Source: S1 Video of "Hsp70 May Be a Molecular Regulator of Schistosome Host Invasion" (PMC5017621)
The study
The authors add chemicals, including drugs aimed at heat shock proteins, to cercariae of the parasitic worm Schistosoma mansoni. Cercariae are the free-swimming, tailed larvae that infect humans through the skin. The authors film how the larvae behave and whether they start host-invasion behaviour.

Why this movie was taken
Many of the drugs are dissolved in DMSO, so the effect of the solvent alone had to be checked. Three labelled panels show cercariae in filtered water (top left), 0.5% DMSO (top right) and 1% DMSO (bottom centre). The larvae were shed from infected snails and kept in culture-plate wells (about 500 or 1,000 per well). Imaging is by light microscopy without fluorescent markers, 40× view, focused on the well bottom; larvae higher in the water are blurred or unseen. The printed clock reads 00h10m in the first frame and 02h00m in the last: clips from about 10 minutes and 2 hours after treatment, not one continuous recording. No scale bar is seen in the frames supplied.

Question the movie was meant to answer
Does DMSO at either concentration change the swimming or distribution of cercariae compared with water, early or late?

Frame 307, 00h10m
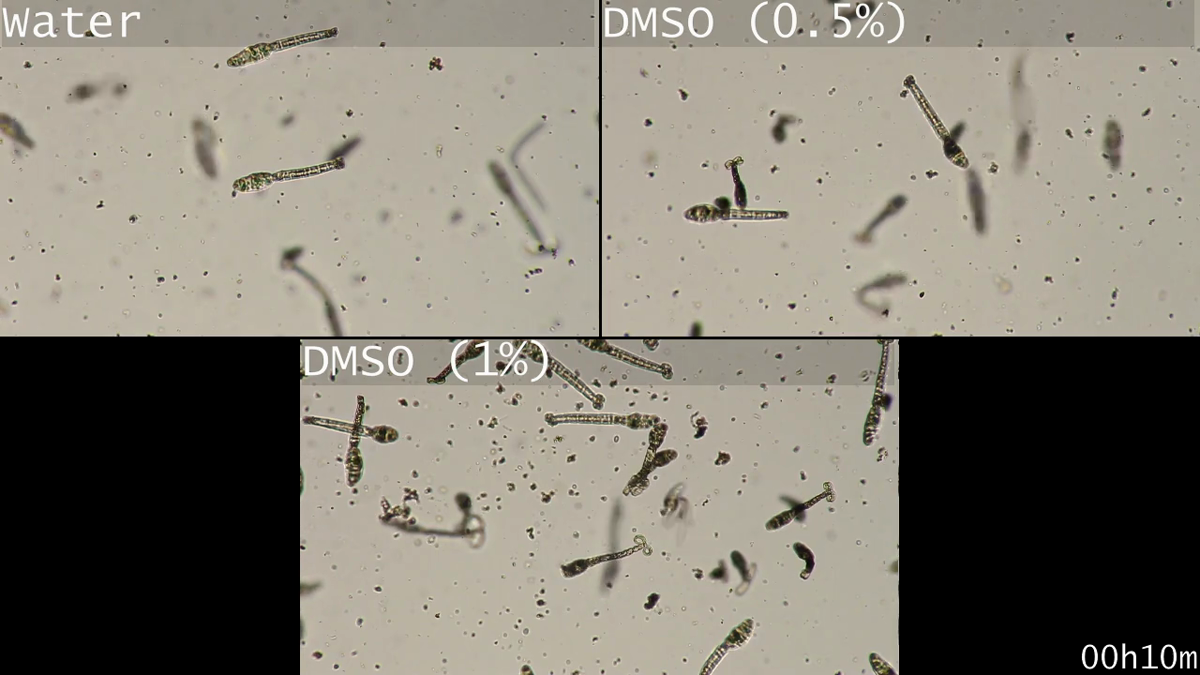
Schistosome cercariae are non-feeding larvae that live off stored glycogen while they search for a host. Each has a muscular head, which carries the suckers and penetration glands and becomes the parasite, and a disposable tail with a forked tip that drives swimming. In other work, S. mansoni cercariae swim mostly tail-first in bursts, drift between them, and spend about half their time attached to the dish (PMC2632657). Skin lipids and warmth switch them to head-first probing, gland secretion and tail loss.

The experiment asks whether DMSO, which crosses membranes easily, disturbs this neuromuscular programme by itself. If it did, drug effects could not be separated from solvent effects.

At 10 minutes, larvae with head and tail still joined are present in all three conditions, so the solvent has not caused wholesale tail shedding. In water and 0.5% DMSO, some lie sharply focused at the well bottom while many blurred ones are higher up. In water, one larva holds a curved tail too crisply outlined to be in mid-beat, so it is probably resting; a few smeared, hooked larvae in 0.5% look more like swimmers. In 1% DMSO more larvae are in focus near the bottom, perhaps because they are sinking or swimming less, but uneven loading or local clustering could also explain it. A few short, dark bodies there may be contracted, tailless or seen end-on.

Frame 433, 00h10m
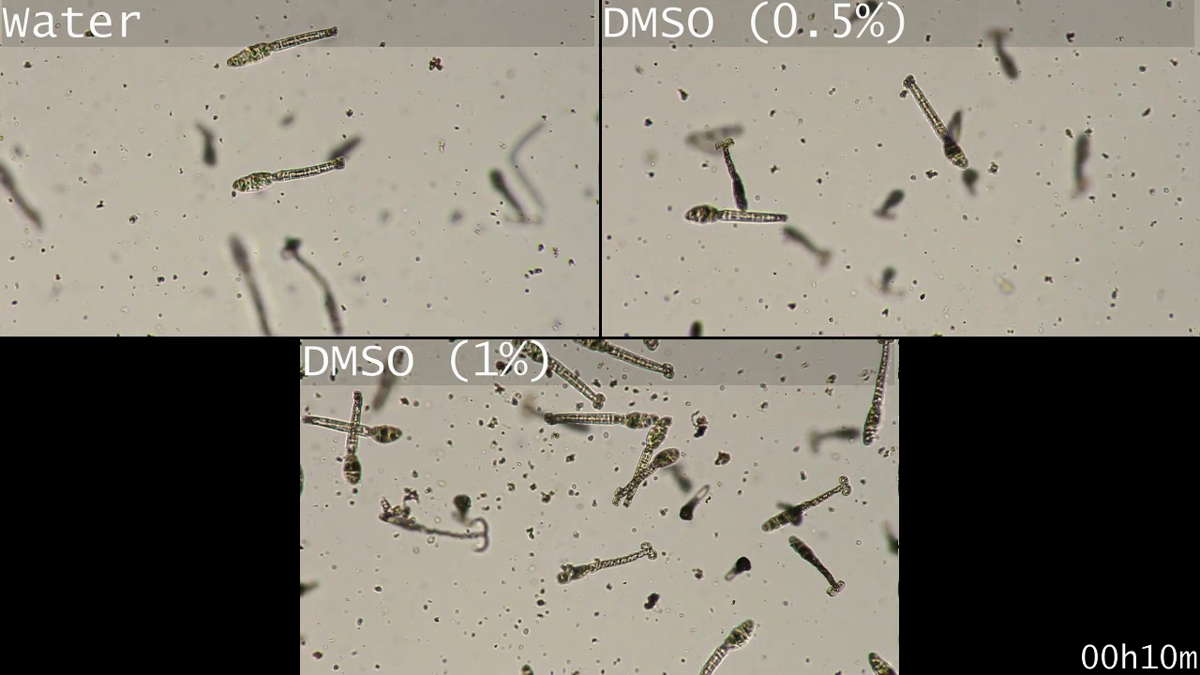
Cercariae in all three conditions are still alternating swimming bursts with rest, so neither DMSO dose has abolished tail contraction or the control that stops and starts it. In water, blurred larvae arrive and then hold position. In 0.5% and 1% DMSO, swimmers with hooked, motion-smeared tails straighten and hang nearly still, with forks visible. In other work, striated tail muscle powers these strokes and spends a glycogen store that cannot be renewed (PMC2632657), so resting probably spares fuel while the spread fork slows sinking.

Most focused larvae keep their places on the bottom, but some in 1% DMSO change head shape there, so lying still is not paralysis; the circular and longitudinal muscle layers of the head wall (PMC9062357) probably drive this. One short, dark body in 1% unfolds into a larva with a forked tail, so posture or tilt, not tail loss, explains it. The crowding there still cannot be assigned to the solvent.

The larva with the curved tail in water stays bent throughout, which confirms a held posture rather than a stroke.

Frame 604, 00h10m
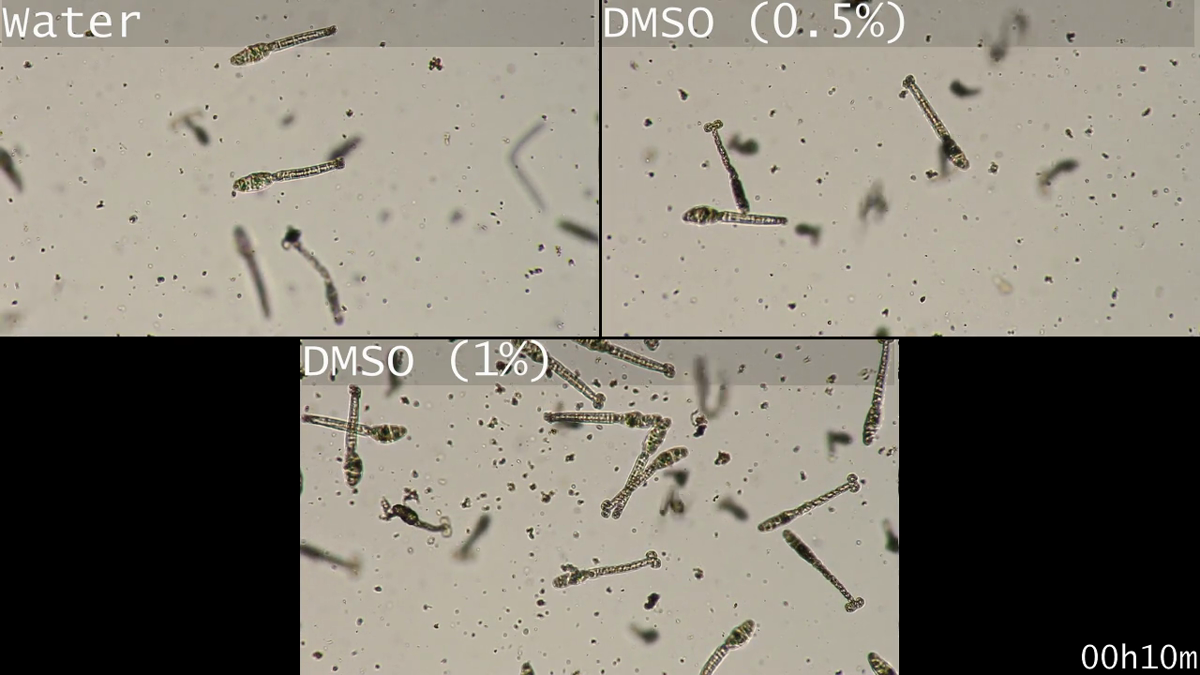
Cercariae in all three conditions start and stop tail beating independently, as expected if each larva's own nervous system times its bursts. In water, one larva leaves its resting place in a smeared burst and stops a short way off, while another starts later. In 0.5% DMSO, some newly arrived swimmers settle just as others that had hung still begin beating. In 1% DMSO, both compact, dark larvae near the centre launch, one early and one late, so these too are living swimmers at rest. DMSO has therefore spared both the trigger for a burst and the contraction itself.

Bottom larvae also move their heads without swimming, and this happens in water too. One there squeezes its head into a short, rounded shape within a fraction of a second of playback and then slowly stretches it out again, the pattern of a fast longitudinal contraction reversed by circular muscle. In 1%, two larvae on the bottom lengthen while roughly keeping their positions. Another, lying among debris, draws up its head and bends its tail just after a neighbour bursts into motion against its fork, so it may be reacting to touch. Most other bottom larvae barely move in any condition, so neither stillness nor head movement there is specific to DMSO.

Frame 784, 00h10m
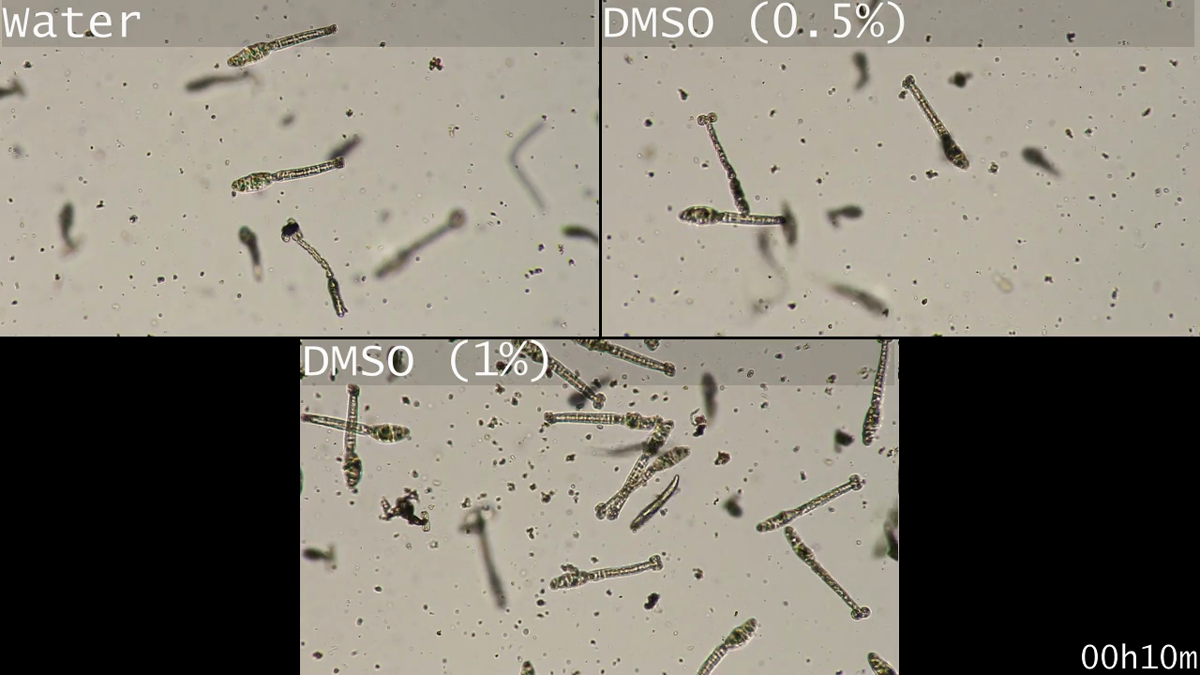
Cercariae in all three conditions now show the passive half of the swimming cycle: after a burst, they probably swing upright and hang in the water. In water, one straight larva steadily looks shorter while keeping its place. In 0.5% DMSO, a new arrival straightens and then does the same, and in 1% a swimmer with a hooked tail unbends and shrinks to a compact, dark shape. A gradual change without beating fits tilting toward the line of view better than contraction. The dense head probably pulls downward while drag on the forked tail holds that end up; in other work, cercariae sink head-down and swim upward tail-first, so this posture would ready them for the next stroke.

The active half persists too: fast swimmers arrive and stop in water and in 1%, and in 0.5% a compact larva stirs late, after a long rest. Larvae on the bottom mostly stay put in every condition, so neither burst nor rest is visibly impaired by DMSO at this early time.

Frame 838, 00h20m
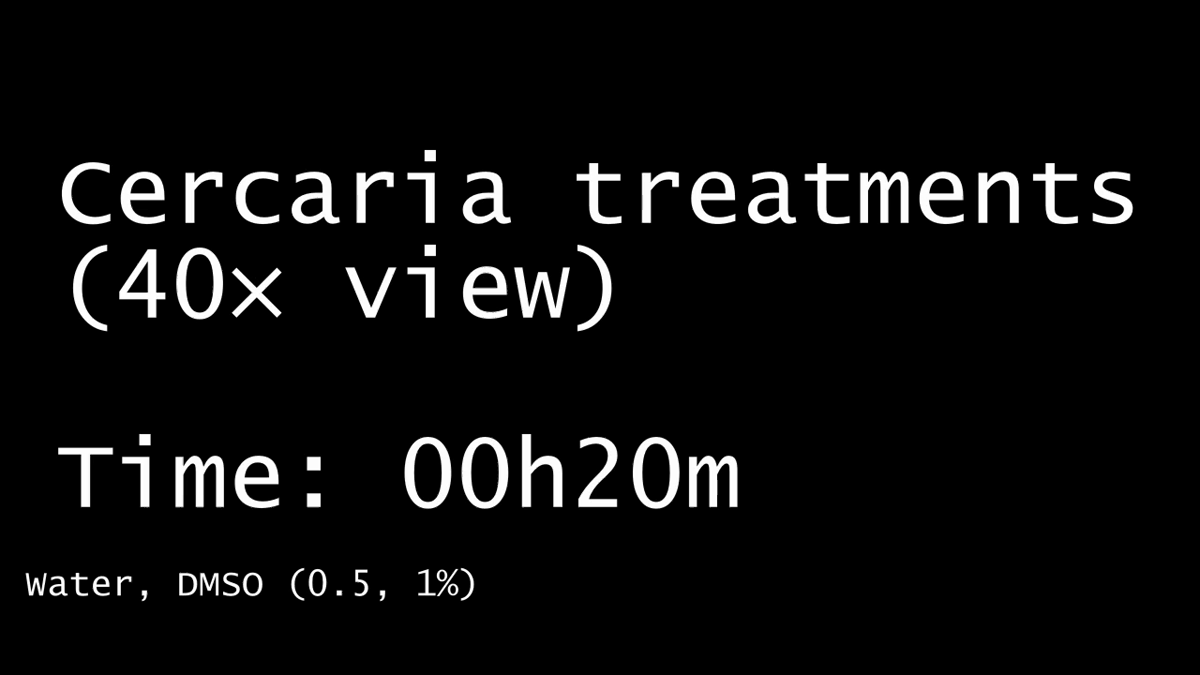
Cercariae in all three conditions end the 10-minute clip in the middle of tail-driven swimming. In water, a suspended larva that had hung still begins a burst and is still beating when the clip ends: its blurred body points a different way at each moment, yet it travels only about a body length. In 0.5% DMSO, one smeared swimmer twists through several postures and then slows into a bent rest, a second disappears from view, and a compact larva near the upper edge opens out at the very end as if launching. In 1% DMSO, a larva at the field edge travels along it with a strongly bent, blurred tail, and another keeps shifting among the resting larvae near the centre. Both the trigger for a burst and strong tail bending therefore survive at the higher dose, although these few swimmers cannot show whether bursts are equally frequent or fast.

Larvae on the bottom mostly keep their places in every condition, as before. The 20-minute title card shows no larvae, so it says nothing about slower effects of DMSO, such as fatigue or gradual sinking; that needs the next clip.

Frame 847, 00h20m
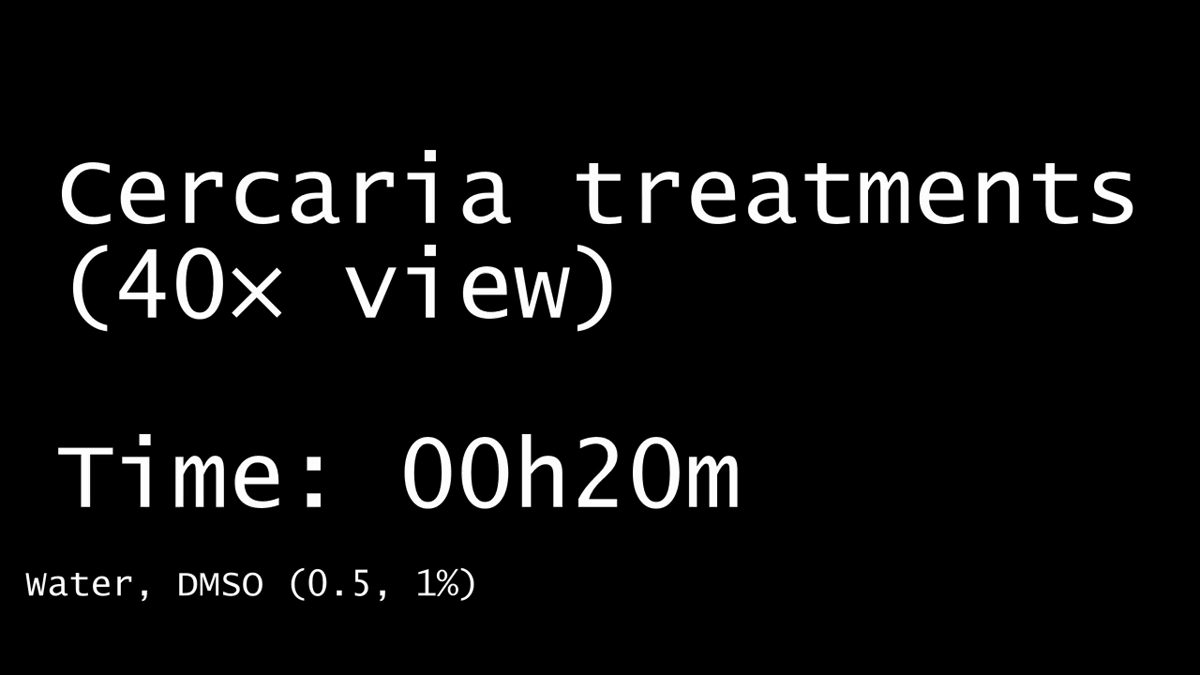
No cercariae are visible in this interval, because the 20-minute title card stays on screen, so nothing new can be said about their swimming or where they sit in the water. The break hides about ten minutes of treatment, and larvae in the next clip cannot be matched one by one to those seen earlier.

The comparison that matters next is between conditions at the same time. DMSO is a small molecule that probably equilibrates across the larval surface within minutes, so a direct effect on nerve or muscle should already have begun to show by 10 minutes. A slower cost, such as faster glycogen use or gradual loss of muscle function, would instead appear as fewer bursts and more larvae settled on the bottom in DMSO than in water. Settling in all three conditions alike would point to ordinary ageing or fatigue.

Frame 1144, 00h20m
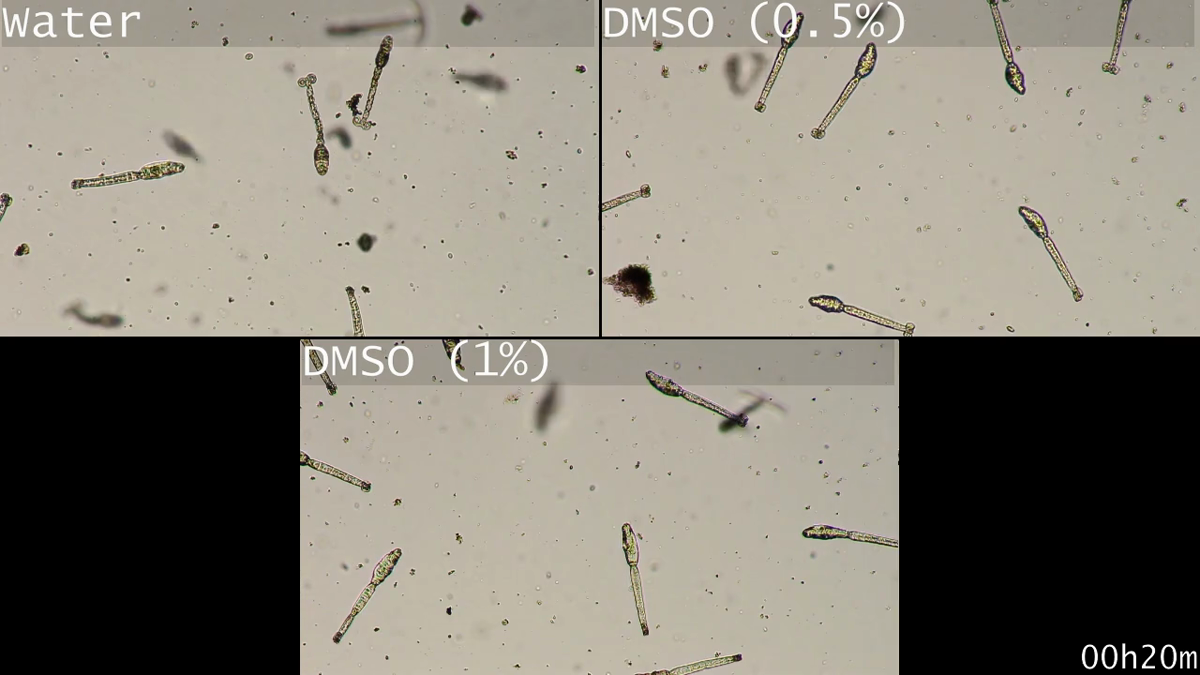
At 20 minutes, cercariae in all three conditions still have head and tail joined wherever the whole animal is in view, so another ten minutes in DMSO has not triggered the tail loss that accompanies invasion. Larvae lie sharply focused on the bottom in every panel, but about half a dozen blurred ones remain suspended in water, against one or two at each DMSO dose. That could be an early sign of more settling in solvent, yet the fields are small, swimmers come and go, and 0.5% DMSO had many suspended larvae at 10 minutes.

Suspended larvae in water and 1% DMSO still spread their tail forks, which would slow sinking. Most larvae on the bottom, including those in water, end in a compact or curled tip, probably because the fork is folded at rest. In 0.5% DMSO, one suspended larva is looped, so its tail can bend. Whether any larva is beating needs the next frames.

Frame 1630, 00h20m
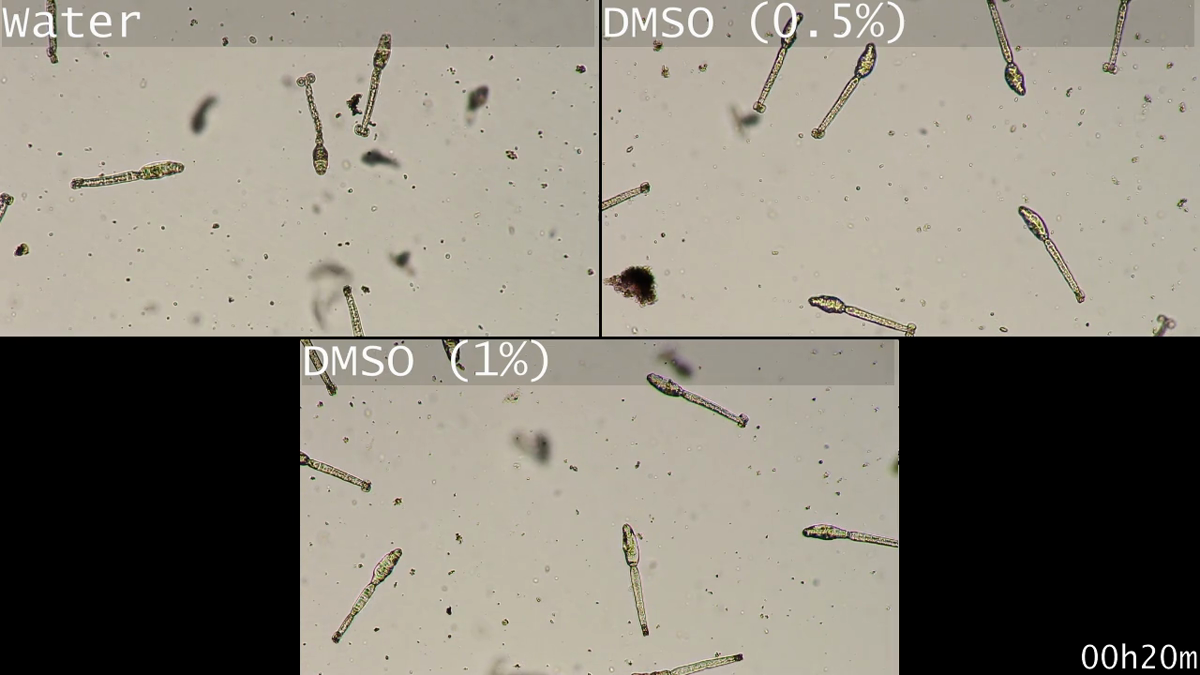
Cercariae in all three conditions are still cycling between tail-driven bursts and hanging rest at 20 minutes, so longer exposure has not blocked the nerve-to-muscle steps that start and stop a stroke. In water, one swimmer arrives with a curved, smeared tail, hangs straight, then bends and smears again. A neighbour stretches out after a burst, then gradually looks shorter, again as if tilting upright.

In 0.5% DMSO, the looped larva unbends, shifts and settles into the same foreshortened pose. In 1% DMSO, one larva hangs compact, fires a short burst part-way through that leaves it almost where it was, hangs compact again, and begins another burst near the end. Short bursts split by longer rests, with little net travel, would hold a larva at its depth cheaply. Another larva there rests, then moves off past one on the bottom.

Two more swimmers enter the 1% field, making four suspended larvae and weakening the earlier hint of extra settling. Water still usually holds more, but passing swimmers make such counts unreliable. Larvae on the bottom stay put in every condition, but one in water pulls its head in as a swimmer sweeps past it and then re-extends it, so it is resting rather than unresponsive.

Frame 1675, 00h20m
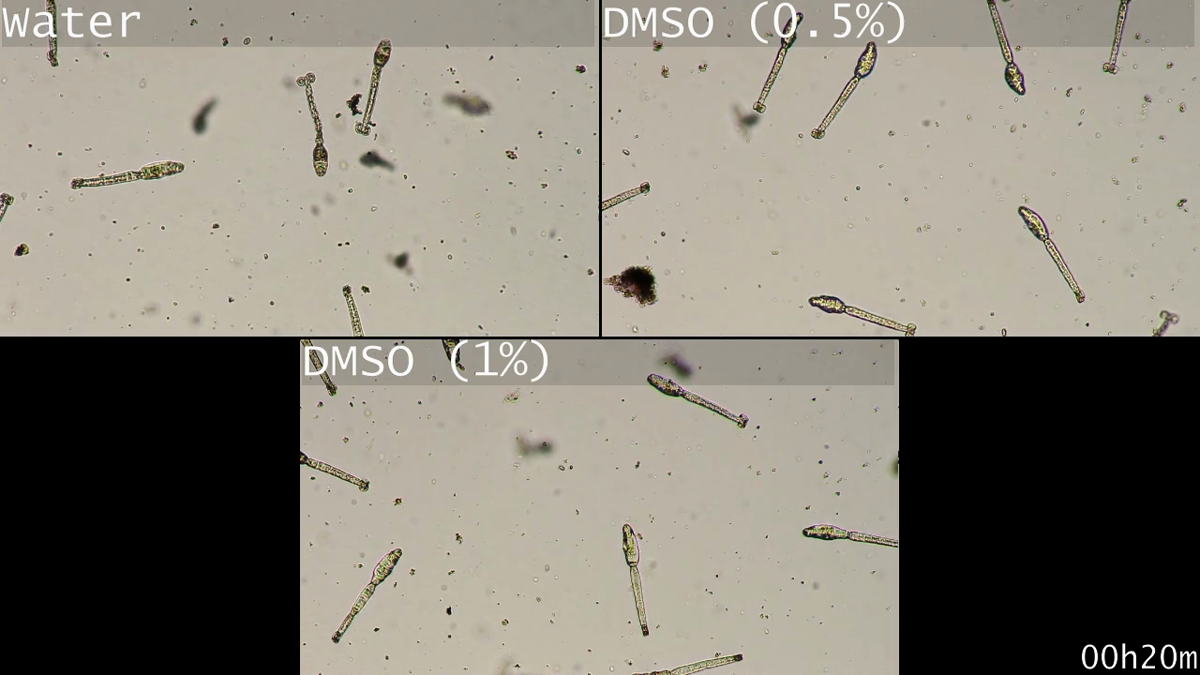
Cercariae in water and 1% DMSO each pass between burst and rest, so at 20 minutes neither the rest nor the ability to leave it is peculiar to solvent. In water, one swimmer swings its curved, smeared tail straight and leaves the field. Another, compact at first, suddenly lengthens into a blurred, pale-centred shape and then points a different way at each moment while nearly holding its place. A change this fast fits the start of a tail burst, with the tail sweeping alongside the body, better than the slow passive tilting seen after bursts.

In 1% DMSO, the suspended larva that was already beating stops early in the interval and then holds a bent shape, so its tail muscle can be switched off as well as on. In 0.5% DMSO, the one suspended larva hangs still throughout, as three in water do, so its inactivity is not evidence of impairment. Larvae on the bottom again keep their places in every condition.

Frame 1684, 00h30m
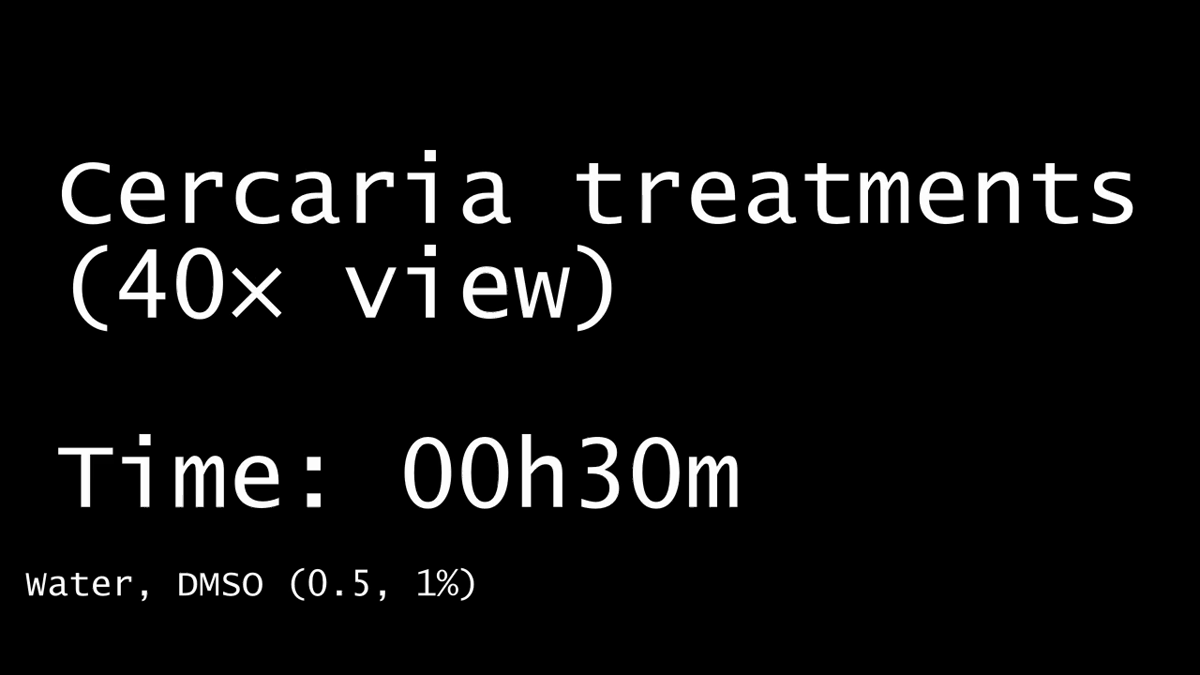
No cercariae are visible at the 30-minute mark, because a title card replaces the three panels, so this interval cannot show whether their swimming or settling has changed. The 20-minute clip ends with head and tail joined in every larva that lies fully in view on the bottom. The solvent has therefore still not provoked visible tail loss, the irreversible step of invasion, although earlier steps such as gland secretion could not be judged at this scale.

In that last view, water holds four suspended larvae, against one in 0.5% DMSO and two in 1%. The lack of a graded loss with dose argues weakly against solvent-driven sinking, but such small counts cannot exclude it. If DMSO were slowly weakening tail muscle or its nervous control, suspended larvae should become scarcer in solvent than in water across later clips, probably most clearly at 1%.

